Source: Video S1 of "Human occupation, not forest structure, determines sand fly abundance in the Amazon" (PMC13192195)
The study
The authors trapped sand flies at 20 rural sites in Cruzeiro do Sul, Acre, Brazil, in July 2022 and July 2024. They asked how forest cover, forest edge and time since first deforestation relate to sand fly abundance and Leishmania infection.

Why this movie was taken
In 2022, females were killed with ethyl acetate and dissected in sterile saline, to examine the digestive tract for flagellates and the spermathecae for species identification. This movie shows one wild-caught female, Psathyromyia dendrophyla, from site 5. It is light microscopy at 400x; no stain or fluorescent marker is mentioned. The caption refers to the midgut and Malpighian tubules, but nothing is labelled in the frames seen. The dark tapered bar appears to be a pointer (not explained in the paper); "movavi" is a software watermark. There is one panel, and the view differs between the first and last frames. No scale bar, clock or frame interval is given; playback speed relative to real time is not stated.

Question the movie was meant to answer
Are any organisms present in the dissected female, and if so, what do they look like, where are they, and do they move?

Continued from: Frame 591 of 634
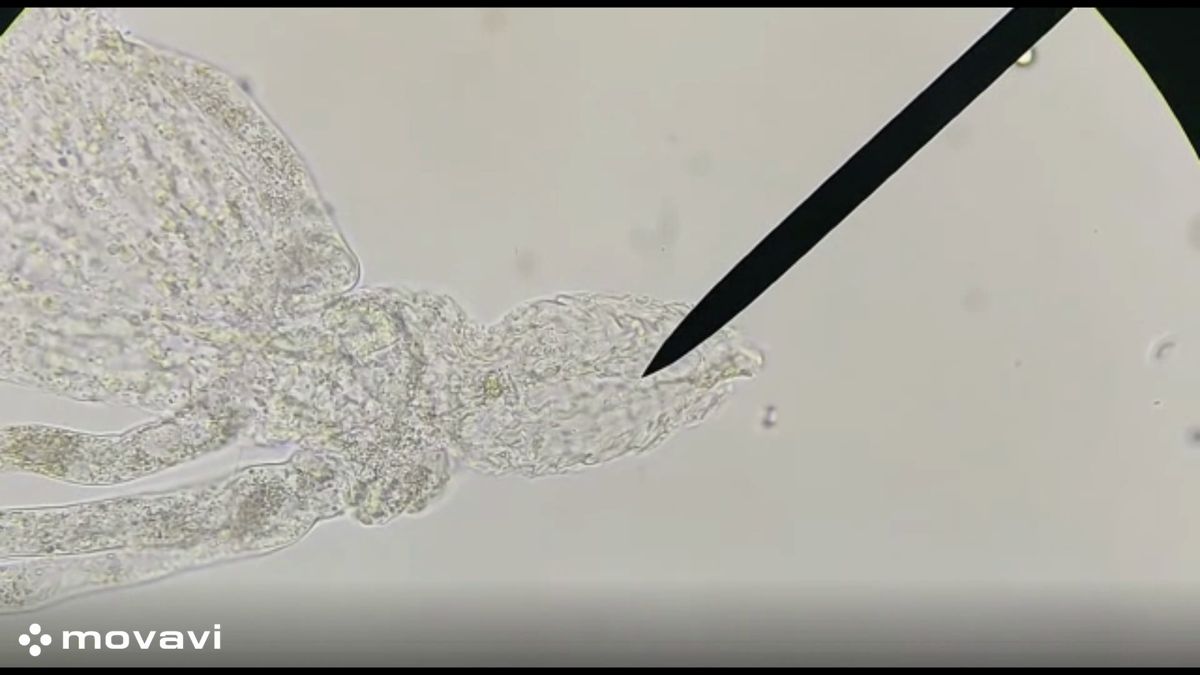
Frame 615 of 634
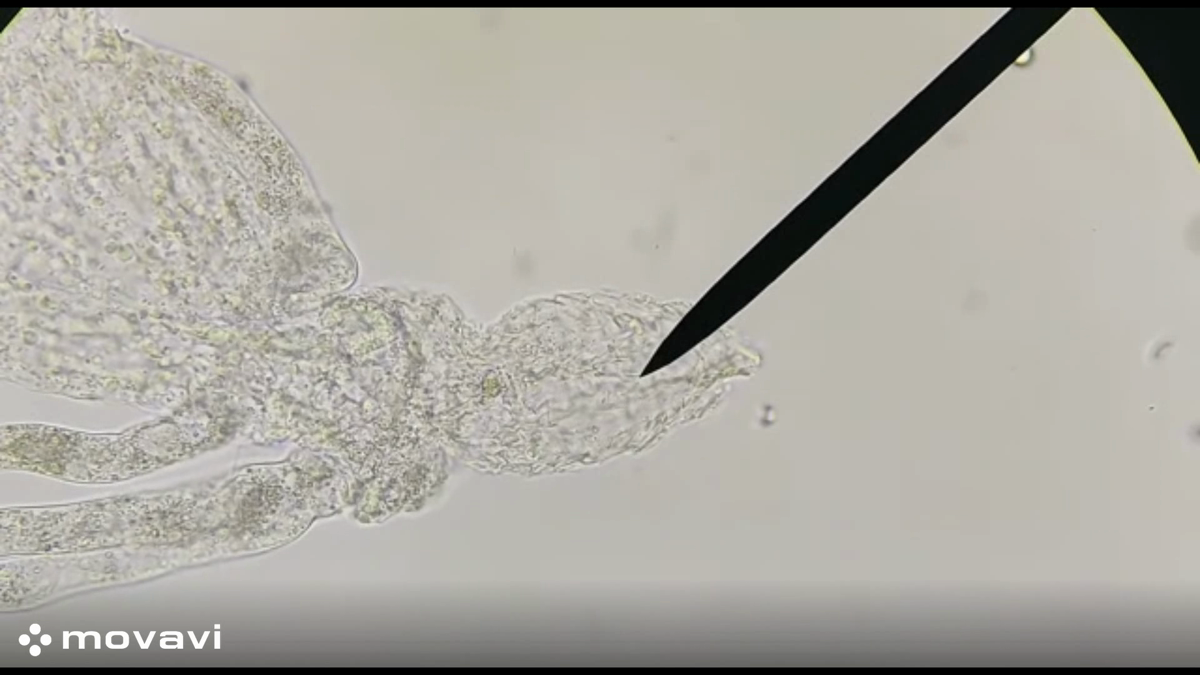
The gut and Malpighian tubules remain passive to the end of this interval. The midgut sac, the collar where the tubules join and the marked lobe keep their outlines, and the slight displacement is shared by the tissue, the pointer and the edge of the lit field, so mainly the camera's view moved and no muscle contracted. Focus changes little, and the lobe's short curves and lengthwise ripples stay in place, as does the rounded inclusion near the collar. This again fits fixed wall folds better than a freely swimming population.

The tiny speck in the open saline shifts a little further relative to the curved particle beside it and keeps its earlier direction, while the larger speck beyond the lobe's tip stays put. Such a small, steady displacement suits weak local drift, not flagellar swimming. Nothing leaves the tip. Attached flagellates with fine beats are not excluded, so the pointer's target remains unidentified.

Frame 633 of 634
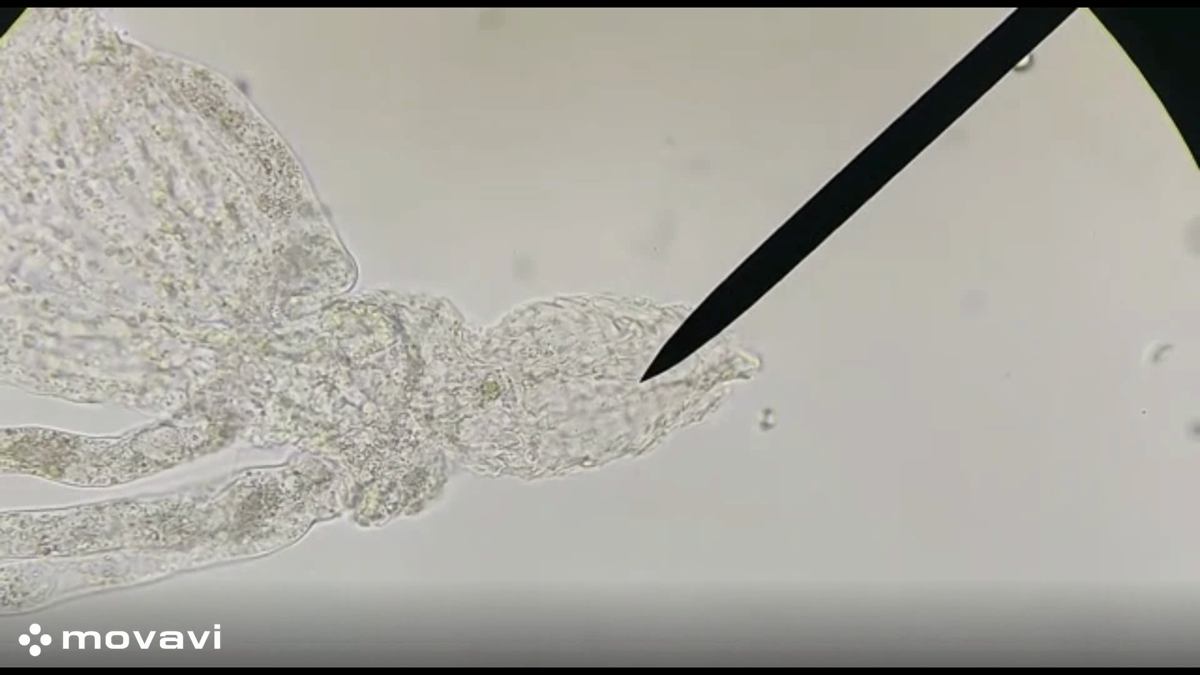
The gut and Malpighian tubules stay passive to the end. The midgut sac, collar and marked lobe keep their outlines, and no contraction passes along them. The slight late displacement carries the tissue, the speck beyond the lobe's tip and the pointer together, so the camera's view probably shifted. The lobe's short curves and the rounded inclusion near the collar hold their arrangement, and nothing leaves the tip.

Across the movie, the only self-driven movement is the bending and probing of the slender worms, probably nematodes, in the first view, beside the likely egg. In this second view, while focus was steady, the fine pattern inside the lobe changed about as little as that of the Malpighian tubules, so fixed folds of a probable hindgut wall remain the simplest reading. However, the pointer was aimed there deliberately, and attached flagellates with fine beats could escape this resolution, so the frames neither confirm nor exclude them.

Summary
A female sand fly's midgut digests blood, her Malpighian tubules pass wastes into the hindgut, and the nutrients support egg yolk; parasites can exploit this abdomen. No timing is given, so frame numbers serve as times. In the first view (frames 1 to about 320), a bundle of slender worms, probably nematodes, outlived its host and kept bending. The coils reordered throughout. One worm lay along the pale strand from about frame 169; a second free end pushed across to the strand's far edge near frames 221 to 245, and both had drawn back by frame 293. Bends without local squeezing fit muscles working against internal pressure. The yolk-filled probable egg and torn tissue stayed passive, so saline flow cannot explain the motion. At frame 321 the recording cut to a probable midgut–hindgut junction with Malpighian tubules. There, to frame 633, the organs showed no contraction, and their changing texture followed focus and lighting. The pointer's target, a tapered lobe, held its outline, and nothing visibly left its tip.

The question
The movie answers this partly. Organisms are present: slender, smooth, fairly even-width worms, roughly an eighth as wide as the probable egg, with granular contents and tapered or blunt ends, coiled beside torn host tissue and that egg. They clearly move, as frames 1 to 127 and 133 to 319 show. Nematode is the likeliest identity, but no diagnostic head or tail, species or count is visible, and the host organ holding them is unproven. In the second view (frames 321 to 633), the pointed-out lobe shows short wavy lines but no movement that separates from focus change or view shift; with focus steady, its pattern changed about as little as the tubules' did. Flagellates there are neither confirmed nor excluded, so these frames say nothing about *Leishmania* infection.

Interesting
First, thin host tissue probably encloses the worms. They writhed without travelling, and worm ends repeatedly drew the strand's edge into corners (near frames 81 to 125, 169 to 213, 221 to 245 and 301 to 319); one also shifted the capsule-like structure as it withdrew. This could mean they occupied a gut, tubule or other membrane. I am fairly sure of confinement, unsure of the organ. Staining the wall, sectioning, and sequencing 18S or COI from single worms would locate and identify them.

Second, the probable egg looks full of yolk beside the worms, so infection may not have stopped yolk deposition. In fleas, tylenchid nematodes can castrate the host (PMC3996313), and a nematode taken from a sand fly in Morocco was about 200 µm wide (PMC12567449); worms this thin may be juveniles or a different, slender kind. Confidence is low with one fly. Comparing egg number, yolk and hatching in infected and uninfected females would test it.

Third, the lobe's arcs changed and returned with focus (frames 537 to 569), then stayed put, suggesting pleated hindgut lining. I am moderately sure, but attached organisms remain possible. High-speed phase contrast, Giemsa staining and *Leishmania* PCR on the isolated lobe would distinguish these.

